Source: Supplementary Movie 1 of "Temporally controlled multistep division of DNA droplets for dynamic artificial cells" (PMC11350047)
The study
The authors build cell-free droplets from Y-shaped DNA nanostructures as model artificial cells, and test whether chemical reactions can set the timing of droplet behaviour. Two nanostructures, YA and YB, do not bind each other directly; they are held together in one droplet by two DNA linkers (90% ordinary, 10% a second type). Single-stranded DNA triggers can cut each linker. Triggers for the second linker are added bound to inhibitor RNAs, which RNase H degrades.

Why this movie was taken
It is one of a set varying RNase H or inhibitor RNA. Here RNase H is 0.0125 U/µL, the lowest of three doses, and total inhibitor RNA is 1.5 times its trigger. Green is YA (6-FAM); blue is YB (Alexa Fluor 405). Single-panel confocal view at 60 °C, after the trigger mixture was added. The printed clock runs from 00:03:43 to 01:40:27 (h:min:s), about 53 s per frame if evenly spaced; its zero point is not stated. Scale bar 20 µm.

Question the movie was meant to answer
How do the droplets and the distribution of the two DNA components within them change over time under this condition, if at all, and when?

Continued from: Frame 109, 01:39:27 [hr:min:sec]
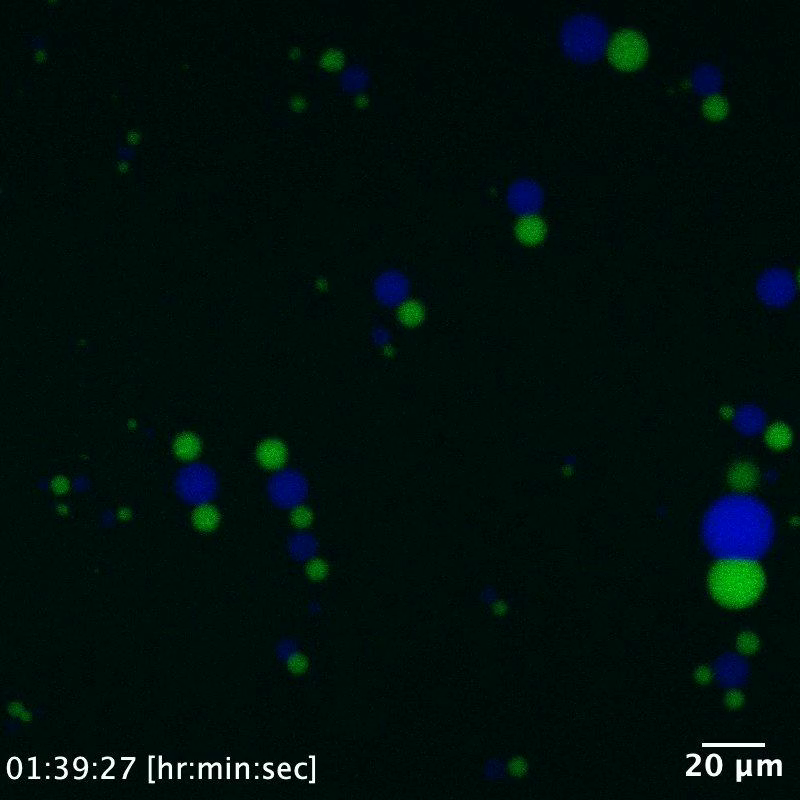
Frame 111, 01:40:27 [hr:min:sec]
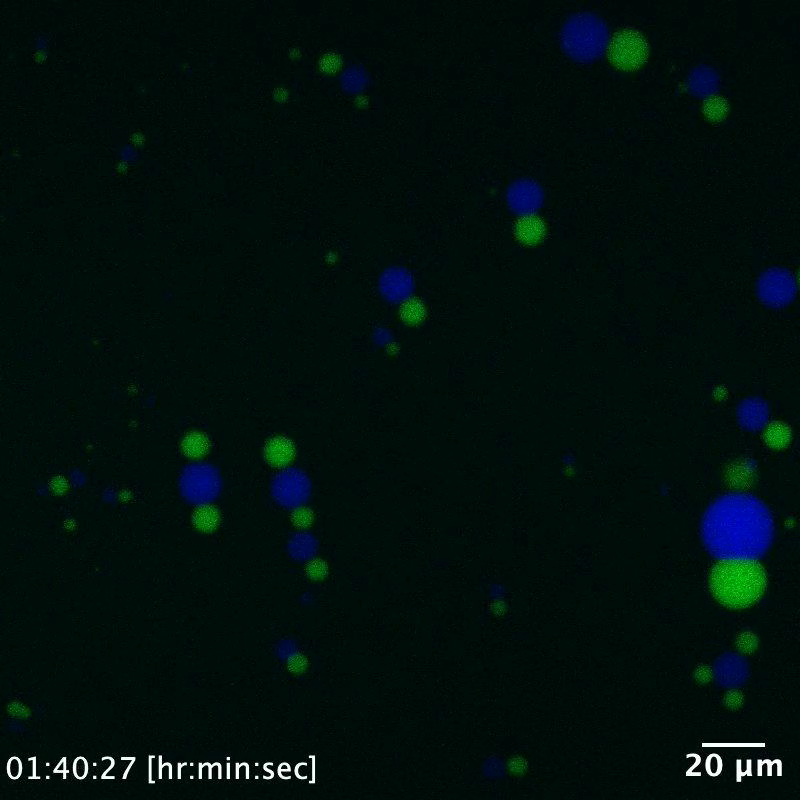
YA and YB are still separating as the movie ends, one small contact at a time. In the three-part droplet above the large edge body, the smaller YA bead, which had come back to touch YB a minute ago, is off again and sits about 4 µm away, while the larger YA bead stays against the same YB. This again suggests that the smallest contacts fail first, with too few bridges left to resist thermal motion or to recapture a bead that returns. Beads already free, such as the central droplet's YA, drift on by several micrometres.

Like-with-like pairing still works: two touching YA beads at the lower left fuse into one elongated body. Both mid-field chains turn by a few degrees as whole bodies, their YA beads keeping their places around YB, so those contacts still move together.

The large edge body keeps its flat YA–YB contact. Demixing therefore began within minutes, but full separation is incomplete at 01:40, probably because RNase H at this dose unmasks second-linker triggers slowly, and because large touching spheres diffuse apart slowly; without the other doses, this movie cannot prove the first.

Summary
These droplets are liquid DNA networks. YA and YB each presumably pair with their own kind, and only the linkers keep the two mixed. At 00:03:43 YA and YB overlapped in most droplets. By 00:06:43 fine YA-rich and YB-rich patches had appeared throughout many droplets, probably because unmasked triggers had cut much of the ordinary linker. From 00:12 to 00:31 the patches merged into larger domains but stayed attached, probably bridged by second linkers whose triggers were still masked. By 00:44 YA had formed rounded lobes around YB. From about 00:54 the YA–YB contacts narrowed until the lobes were near-spheres, while like still fused with like. This fits RNase H slowly degrading inhibitor RNA, so that freed triggers remove the last bridges, although linkers and RNA were not imaged. A tiny YA bead probably came free at 01:06. Convincing separations followed in three bodies between about 01:20 and 01:24, and other small contacts opened by 01:40, one of them closing briefly and reopening. Most larger YA–YB pairs still touched at the end.

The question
The droplets demix early and come apart late and incompletely. YA and YB are mixed at 00:03:43, patchy by 00:06:43, interlocked at 00:17:43, multi-lobed or Janus-like at 00:44:00, and near-spheres on narrow contacts at 01:13:00. Apart from one tiny bead at 01:06, small beads separate from about 01:20, but most larger pairs still touch at 01:40:27.

The movie answers how the components redistribute clearly, and when they do so in part. Separation is unfinished, the clock's zero is unstated, and one focal plane can hide contacts or imply gaps. Alone it cannot show that RNase H sets the delay. The study's companion movies support it: at two and four times the enzyme, patches are also visible by about 6–7 minutes, but YA and YB signals reach the same strong segregation at about 32 and 20 minutes, against about 76 here. That is one field per dose, without a no-enzyme control. Large YA and YB spheres still sit side by side at the end of the fastest movie, so late touching here need not mean intact linkers.

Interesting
1. Droplets seem to lose volume. Treated as spheres, the YA and YB parts of several large droplets sum at the end to roughly one-third to two-fifths of the starting volume, while their signals brighten. Linker loss may compact the network, or DNA may dissolve. Confidence is low to moderate, since hidden lobes, focus and unmixing itself contribute. Z-stacks with calibrated intensities would test it.

2. YA usually forms several caps on a YB core, though one chain has YA between two YB bodies. YA may have lower surface tension or flow differently, or be less abundant. The pattern is clear; the cause is uncertain. Swapping dyes, varying the YA:YB ratio and measuring fusion rates would separate these.

3. Small contacts fail first, and one small bead left YB, touched it again and left again. Surviving linkers may gather at the interface as surfactant-like bridges, a role proposed for linkers in other DNA droplets (PMC10415743), and contacts with few bridges would then be reversible. Attached beads mostly turn with their YB as one body; only the large edge body shows its YA parts clearly moving apart around YB, from about 140° to 170° between 01:13 and 01:26, partly as its cap changes shape. Confidence is moderate for the size trend, low for the mechanism, since small beads also diffuse away faster. Labelled second linkers, FRAP at the contact and detachment times against contact area would test it.

